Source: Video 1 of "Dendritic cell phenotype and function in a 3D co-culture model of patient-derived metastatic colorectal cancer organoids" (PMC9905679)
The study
The authors embed human dendritic cells, grown from healthy donors' blood monocytes, with tumour organoids from patients' colorectal cancer liver metastases in a 3D collagen I gel, and test how the tumour cells affect dendritic cell behaviour, phenotype and function.

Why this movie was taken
It is part of the live imaging of the co-culture. Immature dendritic cells (not given the maturation cytokines) are with the organoid line called "PDTO dense", named for its compact morphology; Movie 2 shows the "cystic" line. Single transmitted-light (brightfield) view, no fluorescent marker. Methods give a 10x objective and frames every 30 s or 1 min; the printed clock (h:min:s) runs from 00:00:00 to 04:24:00 over 265 frames, so about 1 min per frame. Time since embedding is not stated. No scale bar.

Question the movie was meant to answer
How do immature dendritic cells behave around a tumour organoid in collagen over several hours, and do they interact with it?

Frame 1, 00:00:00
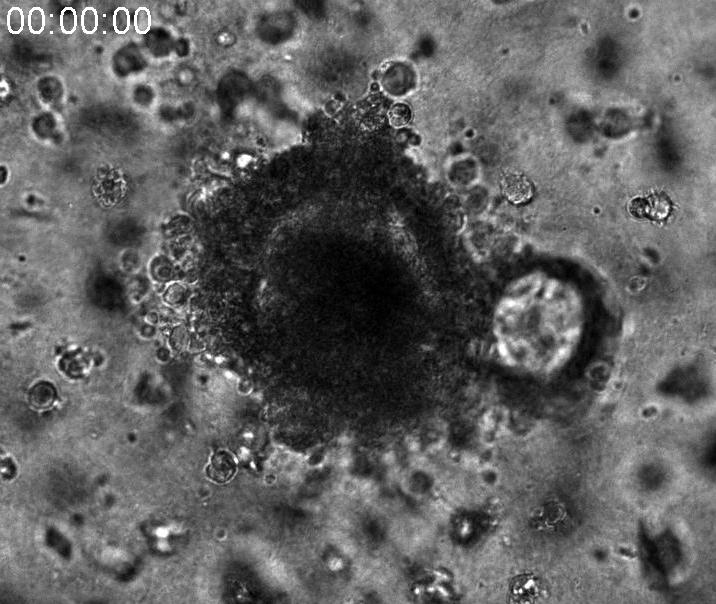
A colorectal tumour organoid sits in collagen I among single cells, many of them probably immature dendritic cells. The tumour epithelium has packed into a mass thick enough to block most transmitted light, which fits the "dense" line, although nothing in the frame names it. A smaller rounded body with a dark wall around a bright centre abuts it, probably a cystic lobe or neighbouring organoid enclosing a lumen.

In other work, human immature dendritic cells migrate in two ways: rounded and amoeboid in porous fibrillar collagen I, or elongated, protrusive and protease-dependent in densely gelled collagen I (PMC5936769). They take up fluid by macropinocytosis and dead-cell material by phagocytosis, for later presentation to T cells. The movie asks whether they patrol around this tumour, stop at it, or take material from it.

At the start, the gel holds scattered, mostly rounded cells, several with the rough, frilled surface expected of dendritic cells, and none in focus is clearly elongated. Round cells and vesicle-like bodies crowd the organoid's margin, especially on the side away from the lumen. These could be attached dendritic cells, loosened tumour cells or dying, blebbing ones; without a marker, shape cannot separate them. One frame cannot show recruitment, so movement and duration of contact will be the test.

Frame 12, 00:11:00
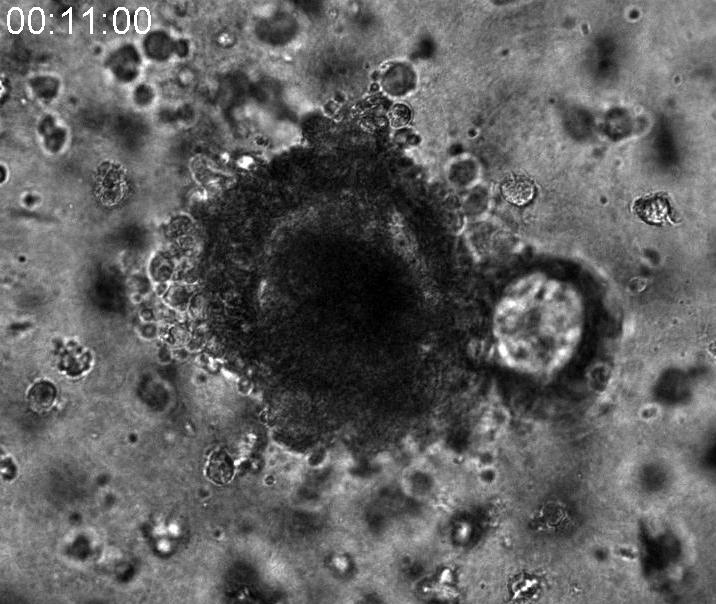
The single cells in the gel, probably dendritic cells, are alive and remodelling their surfaces, but travel little. Over 11 minutes several change outline while staying within about a cell diameter of where they began, which suggests actin-driven probing more than patrolling.

The clearest case is an isolated frilled cell beyond the lumen-bearing lobe. It starts pressed against a smaller round body on its tumour side; between about 7 and 9 minutes the two become one angular profile, and the cell then shows a thin process on the side away from where that body lay. It may have engulfed or crawled over the body, or drawn in a lobe of its own; brightfield cannot separate these.

Below the organoid, a round cell becomes oval while staying beside refractile material near the tumour margin, without visibly taking it in. Margin cells on the side away from the lumen shift and deform against one another, so at least some are probably living. The tumour mass itself keeps its shape, and no cell clearly arrives from the gel.

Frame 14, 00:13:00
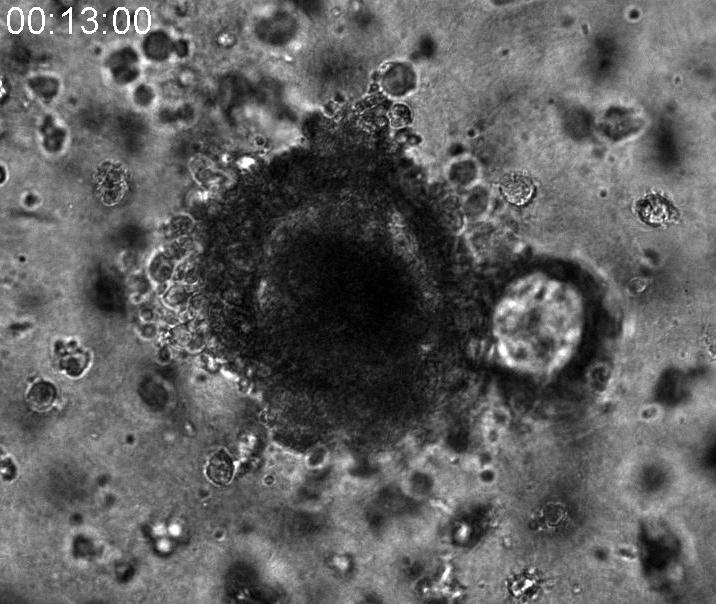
The single cells keep reshaping within a minute or two while staying put, so their cortical actin is probably turning over quickly without the sustained polarity that would carry them through collagen. The isolated frilled cell beyond the lumen-bearing lobe loses its thin hooked process, which is shorter by 12 minutes and gone as a distinct strand at 13, leaving a broader body with a blunt point on that side. A probe that is extended and then withdrawn, or absorbed as the cell spreads into it, fits local sampling better than the start of a migration.

Farther from the tumour, another cell changes from rounded with a clear rim-like lobe to an elongated, angular body between 12 and 13 minutes, possibly by filling that lobe with cytoplasm. On the opposite side of the organoid, a lobed cell gathers into a smoother body with knobs at one end; this could be live blebbing or early death.

The cell beside the refractile material holds its contact without visible uptake, and the tumour keeps its form.

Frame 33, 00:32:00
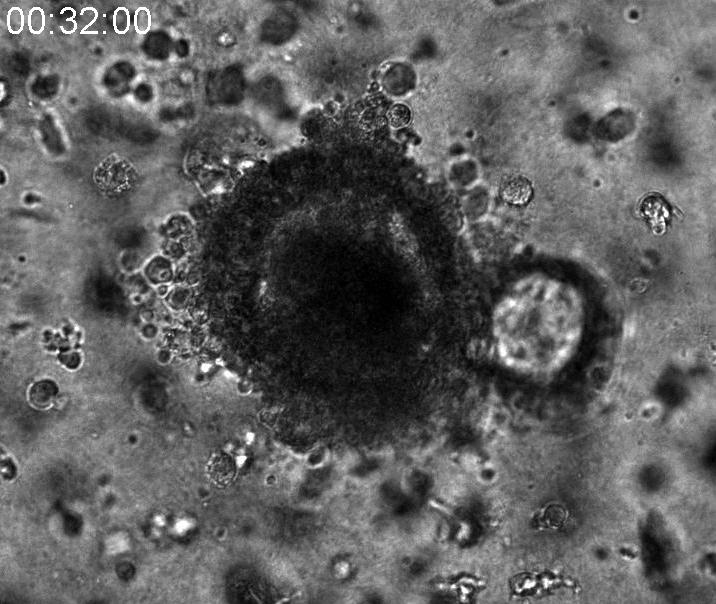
Over these 19 minutes the gel cells still remodel more than they travel, but some now hold a shape for longer. Opposite the lumen-bearing lobe, a frilled, probable dendritic cell pushes out a smooth lobe by 19 minutes, keeps it through about 29 and has largely rounded up by 32, moving less than a cell diameter. That fits a pressure-driven bleb or blunt pseudopod, later withdrawn. A nearby knobbly cell lengthens into a smooth rod, and below the tumour another spreads to about twice its length by 22 minutes; both could be polarising, though neither has crawled far.

The lobed cell sorts itself into a knobbly mass and a dark, rounded body behind it, and the whole shifts by about a third of a cell diameter, mostly away from the tumour. A blebbing cell beginning to polarise would look like this, although a dying cell breaking into fragments remains possible.

At the tumour's upper margin, a pale, granular body broadens against the epithelium, either a spreading cell or a swelling, damaged one. The cell beside the refractile material remains there without clear uptake.

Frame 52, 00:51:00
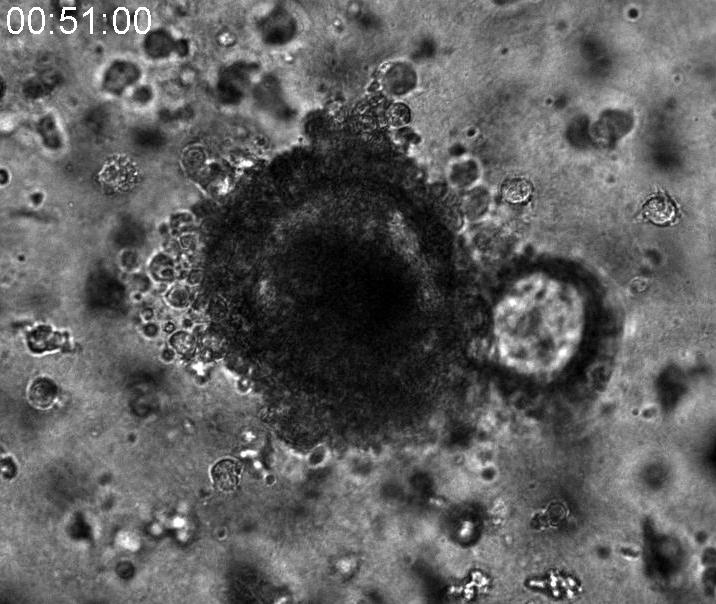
Most cells in the gel retract this time, drawing lobes and processes back in, so cortical contraction is probably winning over protrusion. The isolated frilled cell beyond the lumen-bearing lobe pulls in its lobed tail by about 42 minutes and ends rounded, with fine spikes. The smooth rod shortens, so its elongation was not the start of sustained migration.

One cell instead starts to travel. The former knob cluster draws its dark, rounded rear body in by about 38 minutes, lengthens into one angular body and shifts about half a cell diameter away from the tumour, leaving short knobs and a small dark dot at its rear. Coordinated reshaping with displacement points to a living, polarised cell that has reabsorbed its blebs, more than to fragments; a phagocyte spread over fragments is still possible.

At the upper tumour margin, the pale, granular body becomes less distinct while rounded cell outlines emerge there, through rearrangement or a shift in depth. The cell beside the refractile material grows rounder and stays nearby, as that material rearranges without clear uptake. No cell visibly arrives at the tumour from the gel.

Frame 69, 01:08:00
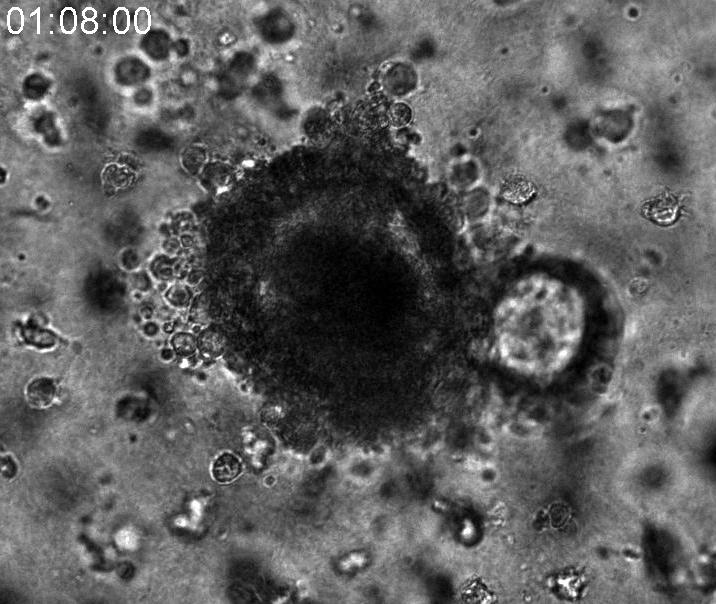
Some gel cells now gather their protrusions on one side, so actin activity is becoming more polarised. The frilled, probable dendritic cell opposite the lumen-bearing lobe loses its all-round granular surface by about 60 minutes, leaving a clear-edged body with a ruffled veil on one side.

The angular body that formed from the knob cluster keeps creeping away from the tumour, now about one cell diameter from where it started. It smooths into an oval by 57 minutes, then tapers toward the tumour into a thin process while its opposite end becomes lobed. With the body moving outward, the thin process is probably a trailing tail and the lobed end the front. Small dark dots lie in the gel just behind the tail, perhaps left by it. The isolated cell beyond the lumen resumes probing, extending a side lobe by about 65 minutes, then shortening it.

At the tumour's upper margin, a rounded cell becomes distinct against refractile material. Below, the refractile material becomes a granular clump beside the persistent round cell, probably through debris rearrangement or a cell's own reshaping; uptake is not visible.

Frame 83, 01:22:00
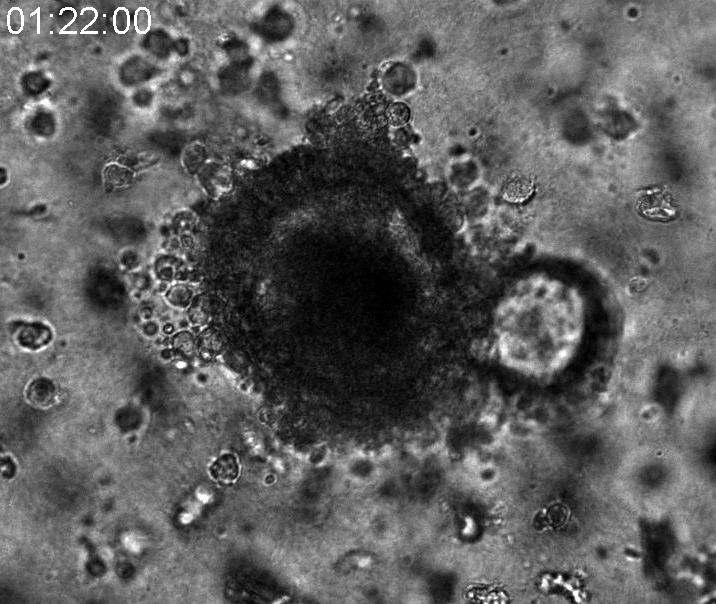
The frilled, probable dendritic cell opposite the lumen-bearing lobe now turns its one-sided actin activity into a directed reach toward the tumour. Its veil stands up from the body at about 75 minutes, swings tumourward by 77 and has lengthened into slender finger-like processes by 82, nearly a cell diameter long. The body does not follow and the processes stop short of the margin cells, so this is probing; one cell cannot show attraction to the tumour.

Indeed, the former knob-cluster cell keeps moving the other way. It withdraws its thin, tumour-facing process by about 73 minutes, rounds into an oval and continues outward, while small dark dots stay in the gel where the process had ended. That fits a migrating cell pulling in its tail. The isolated cell beyond the lumen tapers by about 73 minutes, then becomes compact by 82, with ruffles along one edge.

Below the tumour, the refractile clump dwindles while its persistent round neighbour becomes knobbly. No engulfment is visible, and because other refractile bodies dim too, a depth shift could explain the loss. The tumour keeps its form.

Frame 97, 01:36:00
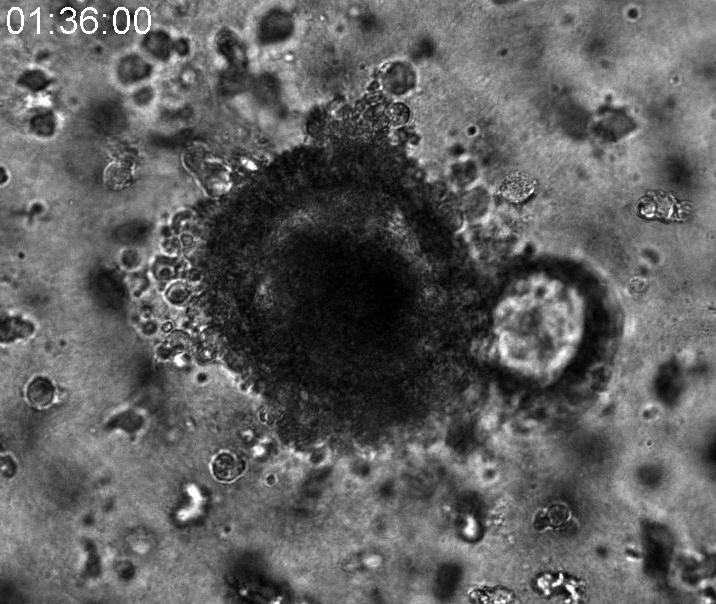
Two gel cells on the side away from the lumen are crawling away from the tumour, so protrusion does become travel in some cells. The former knob-cluster cell puts out a lobe on its far side by about 89 minutes and its body follows by about a third of a cell diameter; since the start it has gone nearly two diameters, and its front reaches the edge of view. A rounded cell nearer the organoid, already about a diameter farther out than at the start, turns angular by 87 minutes and draws out a point away from the tumour by 96, probably through sustained actin assembly at one end.

The frilled cell loses its tumour-directed fingers and ends rounded with a veil pointing elsewhere, so that reach was transient sampling. The isolated cell beyond the lumen elongates and adds a knobbly lobe on its outer side.

Below the tumour, the persistent round cell smooths and gains a clear crescent at its rim. A second refractile body, which has crept about a cell diameter toward it since the start, bends into a hook but stays outside; such movement suggests a living cell or material carried by one, not inert debris. At the upper margin, rounded outlines merge into a pale tongue, perhaps one cell spreading.

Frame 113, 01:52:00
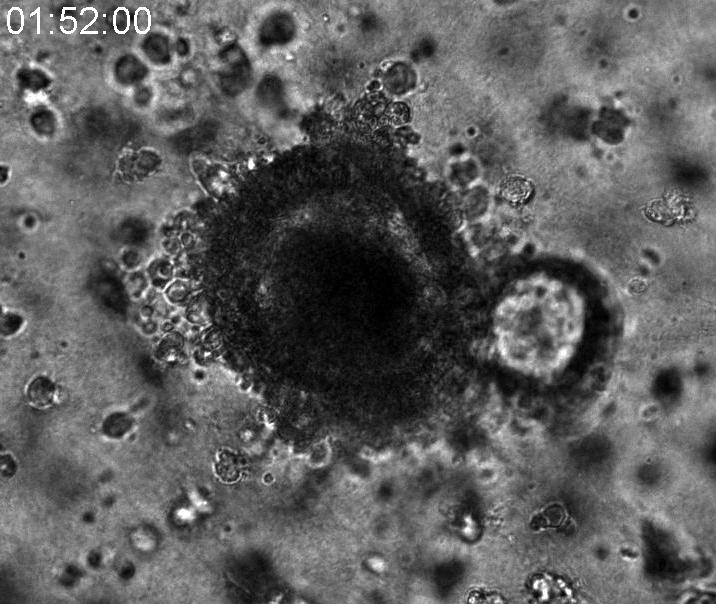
The frilled, probable dendritic cell opposite the lumen-bearing lobe reverses its polarity and shifts toward the tumour, its clearest displacement so far. Its veil breaks up by about 104 minutes, ruffles surround the body by 107, and by 112 a smoother body lies on the tumour side with the ruffles behind. Cytoplasm has probably flowed forward as the rear contracted, but the shift is under a cell diameter and ends short of the margin, so it does not establish attraction.

Indeed, others go the opposite way. The formerly angular cell nearer the organoid moves a further third of a diameter outward, rounding up with a thin process left toward the tumour, probably a trailing tail, and the former knob-cluster cell slides mostly out of view. Beyond the lumen, the isolated cell spreads into a broad, ruffled body.

At the tumour's lowest margin opposite the lumen, a dark, ruffle-edged outline closes around refractile material from about 98 minutes. A cell may be handling or engulfing it, though lying over it would look the same. Below the tumour, the persistent round cell becomes lobed and rough-edged, while the hooked refractile body splits into separate spots, still outside it. At the upper margin, the pale tongue shortens, consistent with retraction.

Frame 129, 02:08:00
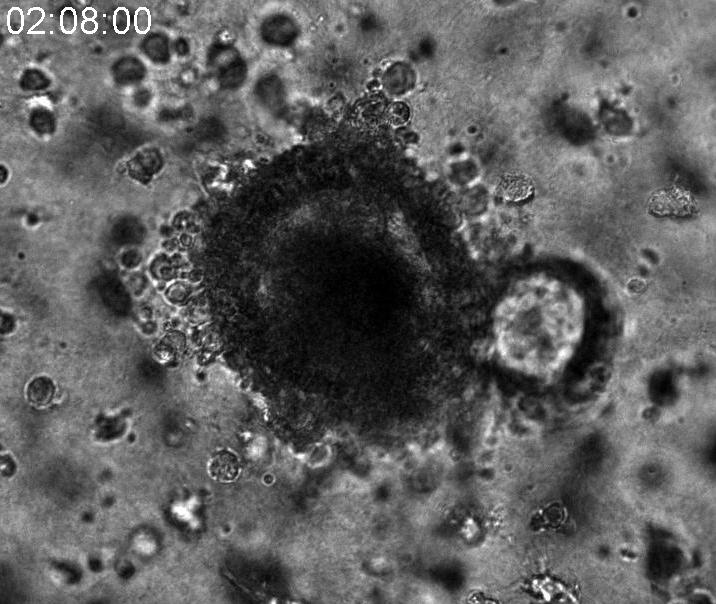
The gel cells keep switching between polarised and rounded shapes, so the force-generating cortex stays active even where cells stay put. The frilled, probable dendritic cell opposite the lumen-bearing lobe gathers its ruffled surface into a darker, angular body by about 120 minutes, staying close to its new position short of the tumour. The cell nearer the organoid loses its thin tumour-directed process between about 117 and 120 minutes, then grows several short lobes. That fits a retracted tail, because the body keeps creeping outward and is now more than a cell diameter farther from the tumour than at the start.

At the lowest margin, the refractile material and the dark outline around it have become one small, bright, rounded body beside a round cell, so cell and contents now look like a single unit. Below the tumour, the persistent round cell turns angular around 120 minutes and rounds up by 128. The neighbouring refractile spot looks larger and blurrier but remains outside it.

Beyond the lumen, the isolated cell tapers, then broadens into a flatter, granular body. Granular outlines emerge at the lumen-bearing lobe's lower margin by 128 minutes, perhaps a cell on its surface, but a depth shift could reveal one already there. The pale tongue at the tumour's upper margin largely disappears, consistent with further retraction.

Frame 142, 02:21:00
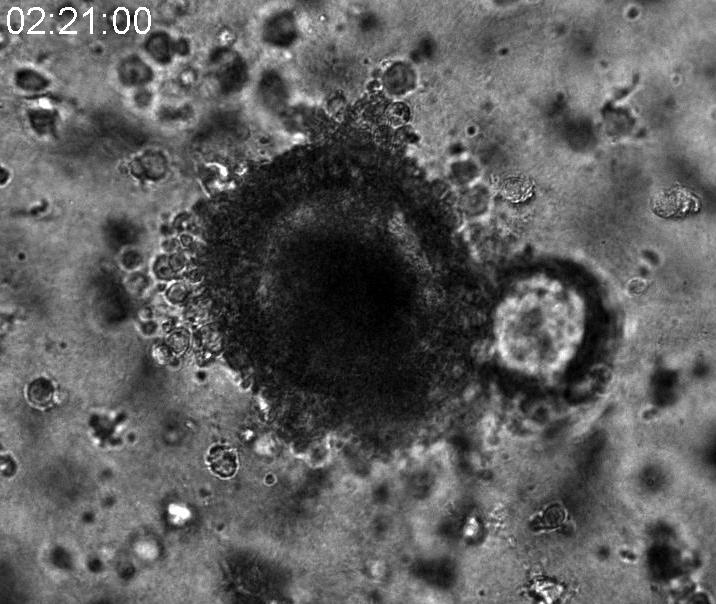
The frilled, probable dendritic cell opposite the lumen-bearing lobe starts another protrusion toward the tumour, this time as a smooth lobe. A clear crescent appears on its tumour-facing side at about 130 minutes, fills by 134 and becomes a rounded body with ruffles behind. That fits pressure-driven blebbing followed by inflow of cytoplasm, but the cell gains little ground.

Above the lumen-bearing lobe, a previously rounded gel cell sends a thin process away from the tumour, which becomes distinct from about 137 minutes and reaches roughly a cell diameter by 141. Protrusion is therefore not consistently aimed at the tumour. The isolated cell beyond the lumen contracts into a smoother oval.

Below the tumour, the persistent round cell develops dark clumps between clearer spaces, perhaps vacuoles or surface folds, as the neighbouring refractile spot dwindles. No engulfment is visible, so uptake remains unproven. At the upper margin, granular material again spreads between the rounded cells, suggesting renewed spreading or a depth shift.

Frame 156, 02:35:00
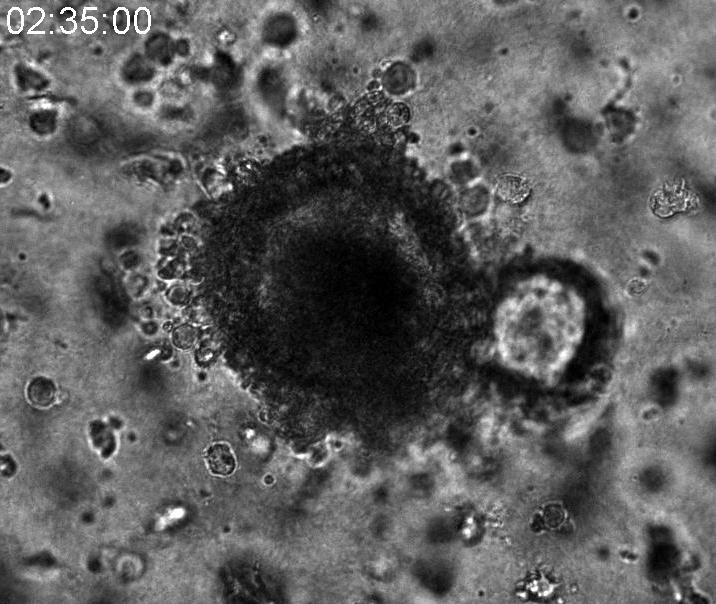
The frilled, probable dendritic cell opposite the lumen-bearing lobe now converts blunt, bleb-like protrusion into spreading and reaches the margin. By 146 minutes it has stretched from a rounded body into a spindle, and from about 145 to 151 its inner tip meets the outline of a margin cell, its first apparent touch, though overlap in depth would look similar. By 155 it has a broad, tapering veil on the side away from the tumour and a darker body just short of the margin, so the contact is not held. A trailing rear or a second protrusion could explain the veil.

Above the lumen-bearing lobe, the gel cell's outward process lengthens to about one and a half cell diameters and becomes knobbly and bent while the body stays put. Its persistence suggests sustained cytoskeletal support, but again without traction that moves the cell. Beyond the lumen, the isolated cell changes from a smooth oval to a notched, frilled body, resuming probing.

On the tumour side opposite the lumen, the small, bright body at the lowest margin draws out into a refractile rod and starts to move off into the gel, leaving one distinct round cell behind it. It could be a cell leaving the margin or material shed from it. The tumour and its lumen keep their form.

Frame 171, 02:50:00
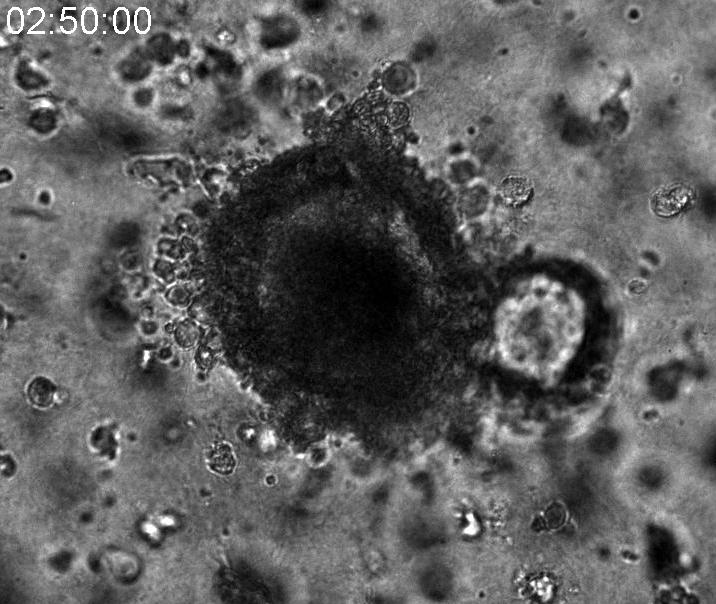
The frilled, probable dendritic cell opposite the lumen-bearing lobe keeps its elongated shape and turns its tapering veil into a blunt, clear-edged body, so polarity is lasting longer here than in most earlier cycles. Cytoplasm has probably filled the veil. Its inner end now lies close to the margin cells; contact is possible, but overlap in depth would look similar.

At the upper margin, a rounded cell emerges beside the peak of margin cells. Ruffled outlines appear above the dark epithelium from about 153 minutes and a smooth, bright-edged body stands out by 161. It may be leaving the tumour surface or coming into focus from another depth.

Above the lumen, the gel cell's knobbly process shortens and thickens while the body tapers into it, probably through partial retraction or cytoplasm moving in; its body hardly travels. The isolated cell beyond the lumen stays broad until about 168 minutes, then compacts into an oval by 170, suggesting rapid contraction.

Below the tumour, the travelling refractile body stretches into a rod and divides into two spots as it heads back away from the tumour. Such shape change with movement again suggests a cell seen out of focus. The lower tumour margin holds its form.

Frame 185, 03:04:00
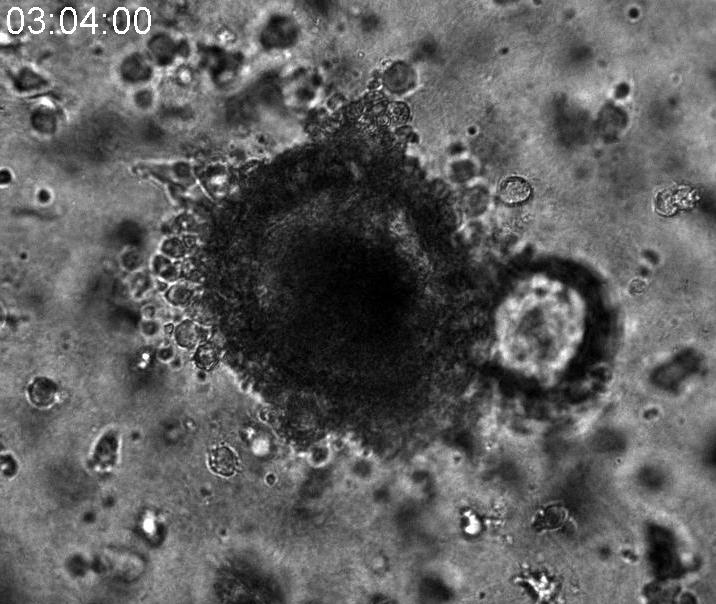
The frilled, probable dendritic cell opposite the lumen-bearing lobe now shifts its bulk toward the tumour, its most sustained inward polarity yet. From about 175 minutes its blunt outer end narrows while a rounded body forms near the margin; by 184 it is a triangle, with a thin tip still anchored outside and a broad inner side reaching down toward the margin cells. Rear contraction probably drives cytoplasm inward, so the outer end now behaves as a tail. Contact looks more likely, but overlap in depth remains possible.

Elsewhere polarity stays independent of the tumour. At the upper margin, the newly emerged cell becomes a complete round profile by about 176 minutes, then breaks into dark lobes by 184, so it is alive and reshaping. Above the lumen, the gel cell rounds up and its process is reduced to a small knob, consistent with retraction. Beyond the lumen, the isolated cell extends a frilled outer lobe. Below the tumour, the cell that has been creeping outward tapers into a spindle and is now nearly two diameters farther out than at the start.

The travelling refractile body's two spots merge into one bright core with a dark halo on one side, probably its own cytoplasm or an effect of focus, so this gives no evidence of engulfment.

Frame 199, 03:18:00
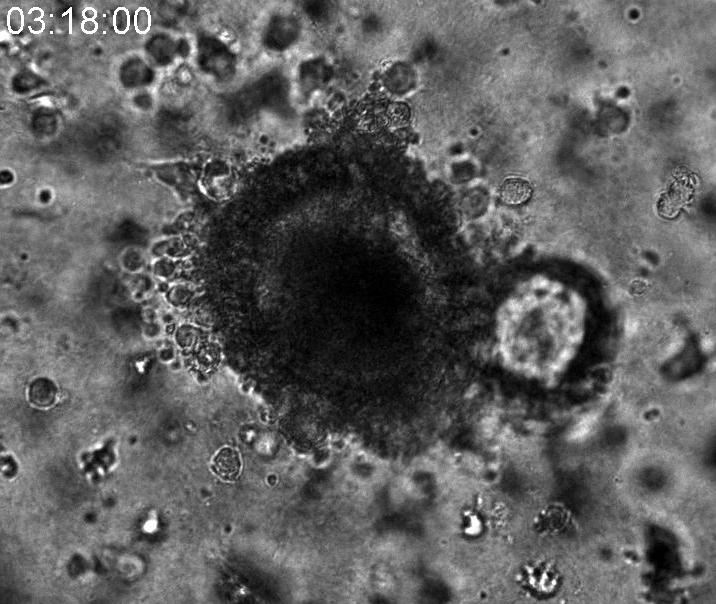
Several gel cells redirect their protrusions without moving. Beyond the lumen, the isolated cell swings its frilled lobe about a quarter turn, from facing away from the tumour to lying roughly along its margin. The lobe fans out by about 189 minutes and turns by 191, and the cell ends elongated along the new axis. Its body stays put, so actin assembly has probably shifted around the cortex to sample new gel, without gaining traction.

At the upper margin, by contrast, the newly emerged cell gathers into a compact, dark body and lifts off the peak of margin cells by about half a cell diameter, with refractile strands still behind it. This looks like departure from the tumour surface, though its origin is unknown.

Opposite the lumen, the probable dendritic cell remains a wedge with its broad end at the margin, while its outer tip thins. That fits a tail being drawn out and strengthens the case for sustained contact, though overlap in depth remains possible.

Below the tumour, the outward-moving spindle collapses into a knobbly, lobed body, and the persistent round cell becomes angular. The travelling refractile body stays a single bright core within its dark halo. At the lowest margin, one cell becomes coarsely granular, through ruffling or early blebbing.

